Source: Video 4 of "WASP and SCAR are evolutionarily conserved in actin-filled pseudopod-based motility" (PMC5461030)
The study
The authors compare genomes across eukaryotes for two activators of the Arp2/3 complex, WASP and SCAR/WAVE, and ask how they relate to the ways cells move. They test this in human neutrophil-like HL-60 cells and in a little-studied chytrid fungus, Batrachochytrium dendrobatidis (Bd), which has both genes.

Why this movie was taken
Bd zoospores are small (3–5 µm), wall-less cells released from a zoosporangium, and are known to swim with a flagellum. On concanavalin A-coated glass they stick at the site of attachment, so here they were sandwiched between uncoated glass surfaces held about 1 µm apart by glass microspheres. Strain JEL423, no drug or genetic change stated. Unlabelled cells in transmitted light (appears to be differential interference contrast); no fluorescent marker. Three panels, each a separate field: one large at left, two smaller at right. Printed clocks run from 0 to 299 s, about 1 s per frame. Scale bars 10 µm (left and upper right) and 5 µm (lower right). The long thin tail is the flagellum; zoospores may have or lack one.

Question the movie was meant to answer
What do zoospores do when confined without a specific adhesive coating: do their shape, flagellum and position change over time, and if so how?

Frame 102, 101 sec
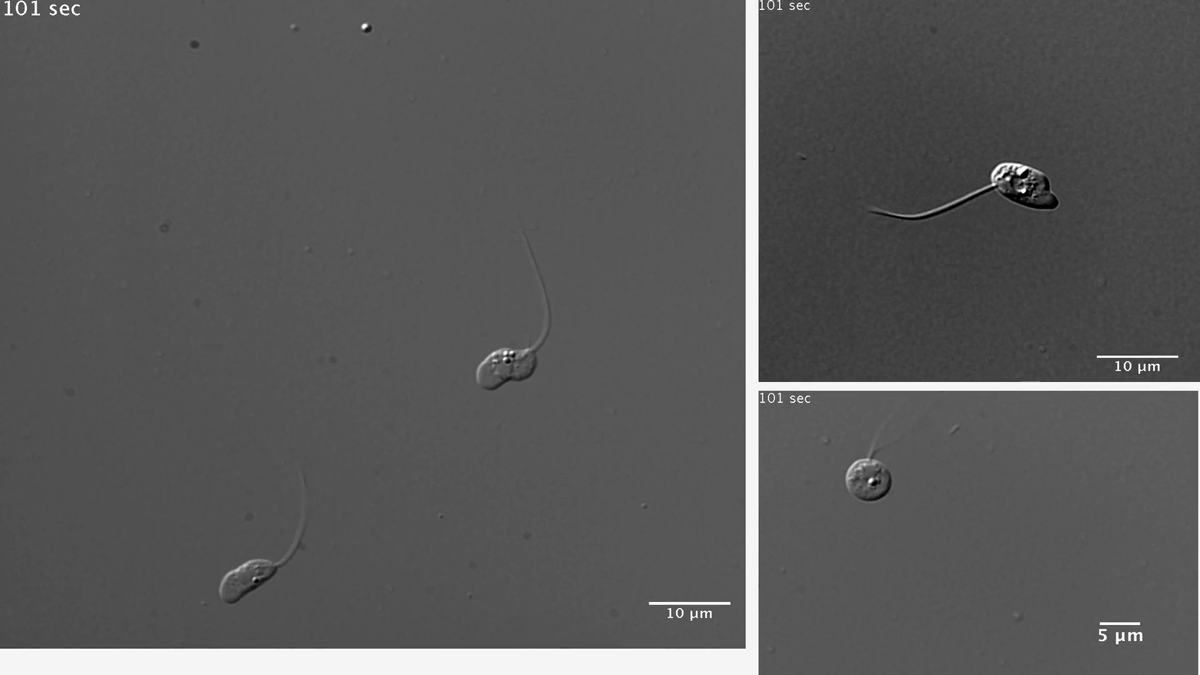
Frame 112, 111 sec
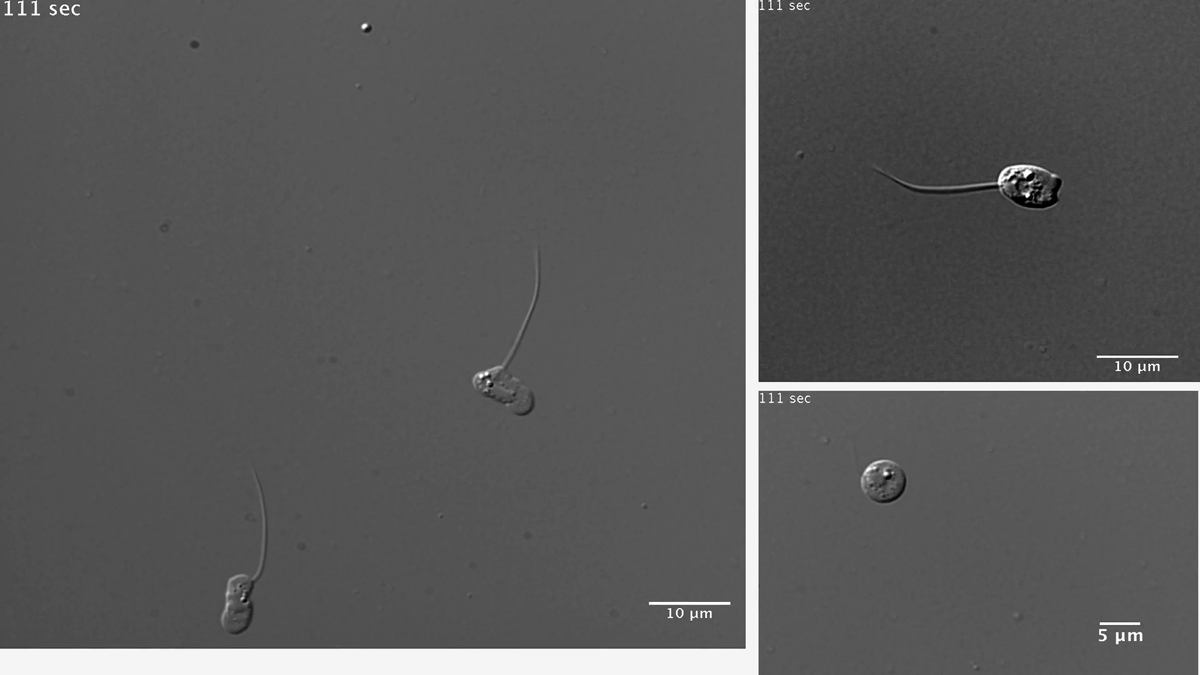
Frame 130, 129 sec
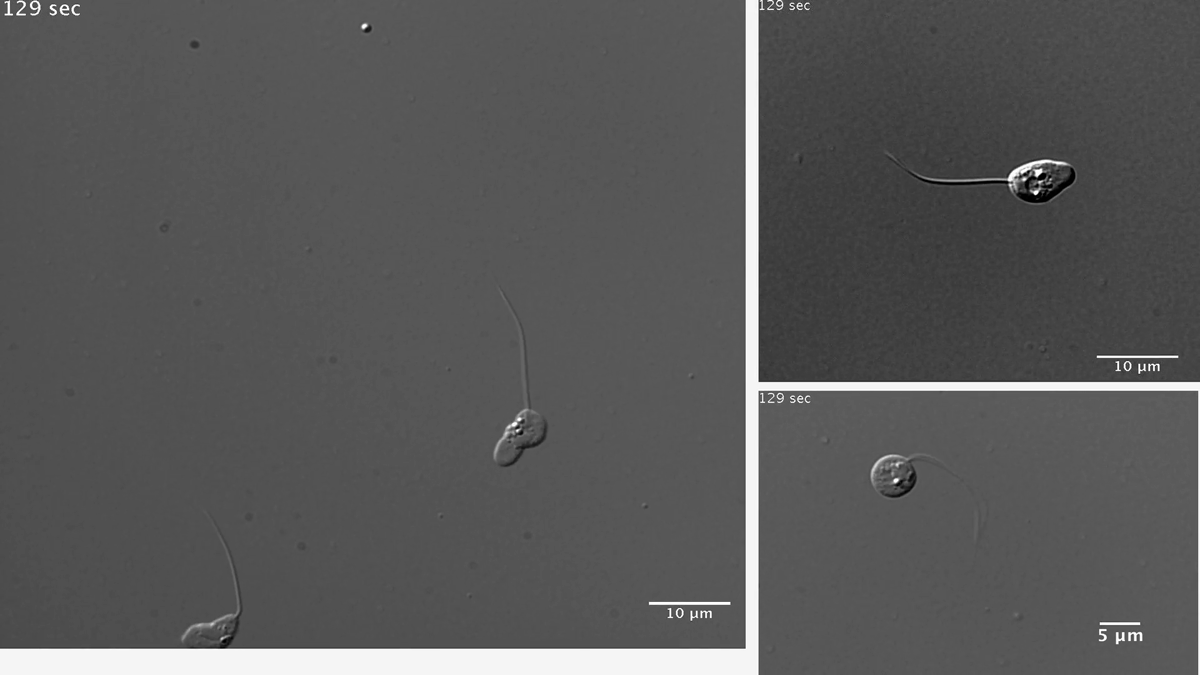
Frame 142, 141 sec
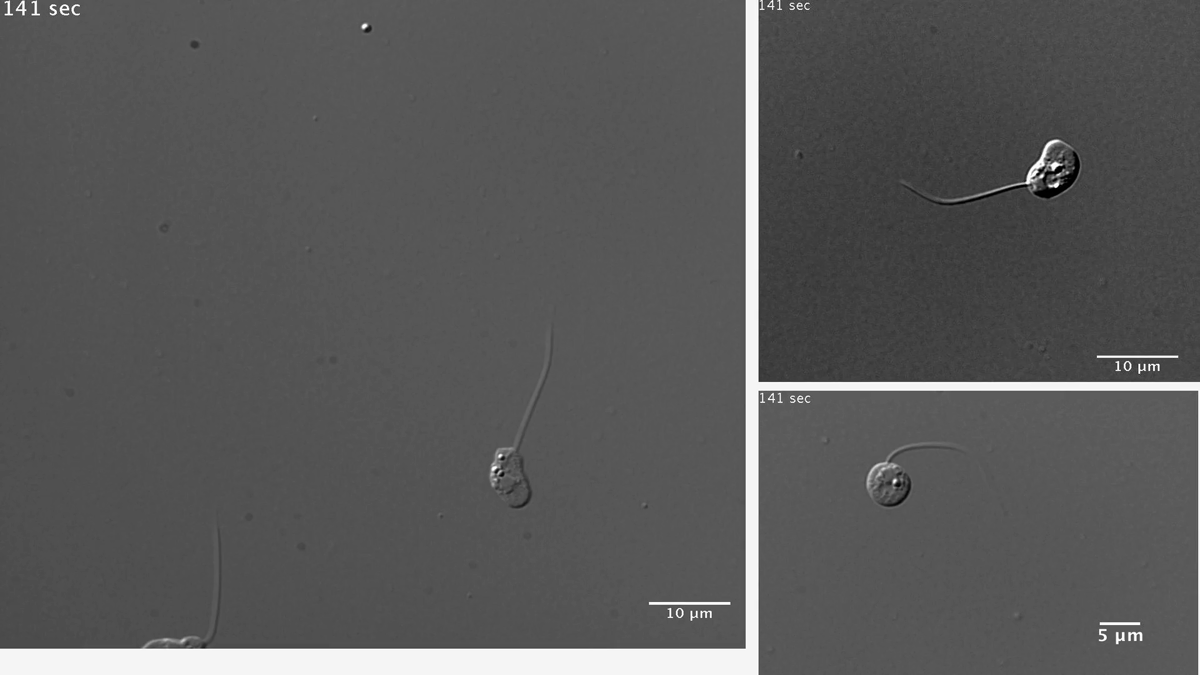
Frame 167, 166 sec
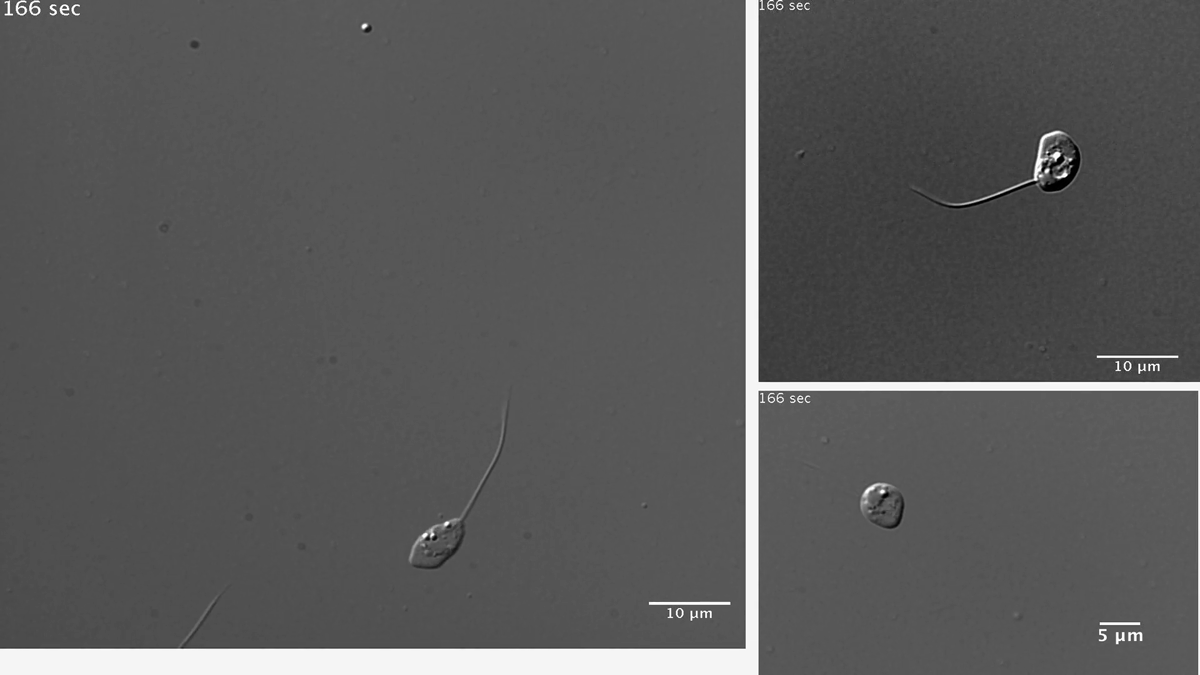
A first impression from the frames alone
One zoospore switches reversibly between amoeboid crawling and whole-body spinning. Seen in frames: the cell crawls with a leading lobe until about 89 s and is a lobeless disc by 92-93 s. Its flagellar base and bright granule then circle together until about 146 s. It regains a front-rear axis, has a clear lobe by 206 s, is a disc again by 245 s and spins once more, at roughly one turn per 4-6 s if none are missed. Rounding comes several seconds before the first spin. Known: swimming chytrid zoospores are compact and rounded, with a posterior beating flagellum. Inference: the disc may be the swimming state held in a gap, so the cell may be toggling between an actin-driven crawling programme and a swimming programme within minutes. Alternatively, it only loses grip and an always-available flagellar thrust turns it. The background asks about shape and flagellum but does not describe this two-state behaviour.

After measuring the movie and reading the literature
One fungal spore alternates between crawling and spinning
One of four spores of a frog-killing fungus filmed between glass plates stopped crawling, rounded up and spun on the spot, then crawled and spun again; the paper already says such spores switch between crawling and tail-driven movement, but does not describe the rounding or spinning.

Cause first: no test in these data shows why this cell spins. The movie has no actin probe, no drug and only one frame per second, and the one proxy I could test for a coordinated flagellar rise came out against it.

What is seen is real, in 1 of 4 tracked flagellates. The cell crawls with an elongated body (aspect ratio about 1.7, net 12 um/min), is a disc by 92 s (1.11), and from about 101 s turns on the spot, nine turns by 147 s at about 5 s each. It re-elongates, crawls from about 166 to 239 s, rounds again by 245 s and makes about five more turns. Both bouts are counter-clockwise. A ramped onset and sharp bodies make aliasing unlikely, and stuck specks barely move.

It is not a clean two-state switch. The cell can be round without turning (93-100 and 146-159 s) and turns while lobed near 275-286 s. Turning declines in a graded way as the cell elongates.

I first thought that the flagellum grew more active just before each spin. Blurred-flagellum frames do reach 64% and 62% as the cell rounds, but they reach 70% at 160-180 s, when no spin follows. Blur is therefore not a marker of the switch. The simplest account is that traction is lost when the pseudopod is withdrawn, and a flagellum that can beat in either state pivots the free body. Fig. 6 supports half of this: with actin or Arp2/3 blocked, pseudopods vanish reversibly and cells become rounder with the flagellum kept, though on a sticky coating where spinning could not be seen. A changed gap height is unlikely, since projected area stays near 31 um2, but the gap was not measured.

Generality is poor. The other three cells in the movie do not spin. Video 3 has one round flagellate that turns, with no transition, and round cells in Video 5 do not spin.

The source paper already states that cells switched from crawling to flagellar motility and vice versa. Figs. 5, 6, 7 and S4 do not show spinning, and only migrating cells were tracked. Spizellomyces can be amoeboid while swimming. What remains is a description of the switch in one cell. Fast imaging of many uncoated, confined cells with CK-666 would test whether lobe loss alone starts the spin.

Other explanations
1. Loss of traction with thrust available throughout (about 60%; the preferred form of the best explanation). FOR: flagellar blur occurs in crawling, re-elongating and spinning cells alike; turning tracks loss of elongation. AGAINST: blur is not constant (2% at 0-50 s) and the disc waits about 9 s before turning; residual adhesion could explain the wait. Not tested.
2. Coordinated switch of actin and flagellar programmes (about 20%). FOR: blur is high as the cell rounds, 64% and 62%. AGAINST: blur is equally high at 160-180 s without spin; lobes and turning overlap; n = 1 cell.
3. Local change of gap height or flow (about 8%). AGAINST: projected area is unchanged (30.2 um2 crawling, 31.0 and 31.4 spinning), stuck specks do not move. Gap height itself was not measured and free flow was not tracked.
4. Failing cell or early encystment (about 7%). FOR: rounding can accompany encystment. AGAINST: it crawls again and keeps its flagellum.
5. Aliasing, drift or splice (below 3%). AGAINST: ramped onset, sharp bodies, granule and flagellar base turning together.

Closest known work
NEAREST: PMC5461030 (source; opened). Same species, assay and movie; states the two-way crawling-to-flagellar switch. Left as new: only the described form of it in one cell, namely rounding, a pause of about 3-9 s, one-handed turning at about 70 deg/s, and overlap of lobes with turning.
PMC4991717 (opened): Spizellomyces zoospores can be amoeboid while actively swimming; no dynamics.
PMC7213984 (opened): Spizellomyces zoospores swim and crawl with actin; passages read do not describe spinning bouts.
PMC7895527 (opened): choanoflagellates alternate flagellate, amoeboflagellate and amoeboid forms within minutes according to confinement, by flagellar retraction; here the flagellum stays out.
PMC7725310 (opened): Bd pseudopod statistics; no switch or spin in the passages read.
PMC12818911 (opened): confined Bd zoospores, vacuoles, encystation; no spinning in the passages read.
PMC7595685 and PMC8249298 (abstracts only): an asymmetric beat rotates Leishmania or makes sperm circle, an ordinary physical basis for turning.

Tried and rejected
Withdrawn after checking: my earlier reading that flagellar beating rises specifically before each spin. Blur is as high at 160-180 s without spin and in 19 of 172 and 35 of 184 non-spin windows. Focus: body texture sharpness is steady (11.4-12.0 up to 276 s, 10.9 after), and flagellar contrast correlates only weakly with it (rho 0.12 overall, 0.18 in non-spin frames), so body defocus is not the main cause of blur, but a flagellum leaving the focal plane is not excluded. The same blur score fails on the left upper cell (frames seen as sharp score 1.8-1.9, below blurred ones), so blur could not be compared between cells. First segmentation locked onto panel borders, redone. First flagellum-length measure read 0% blur everywhere, including visibly blurred frames. Granule angle is noisy because shading is fixed in the lab frame; polar registration used instead. Autocorrelation gave no clear period. One script printed nothing, rerun; large angle steps at 195-196 s in the left upper cell coincide with a looped flagellum, not a spin. That cell also turned about 180 deg while lobed at 275-299 s, slowly and in the other direction, which is not spinning.

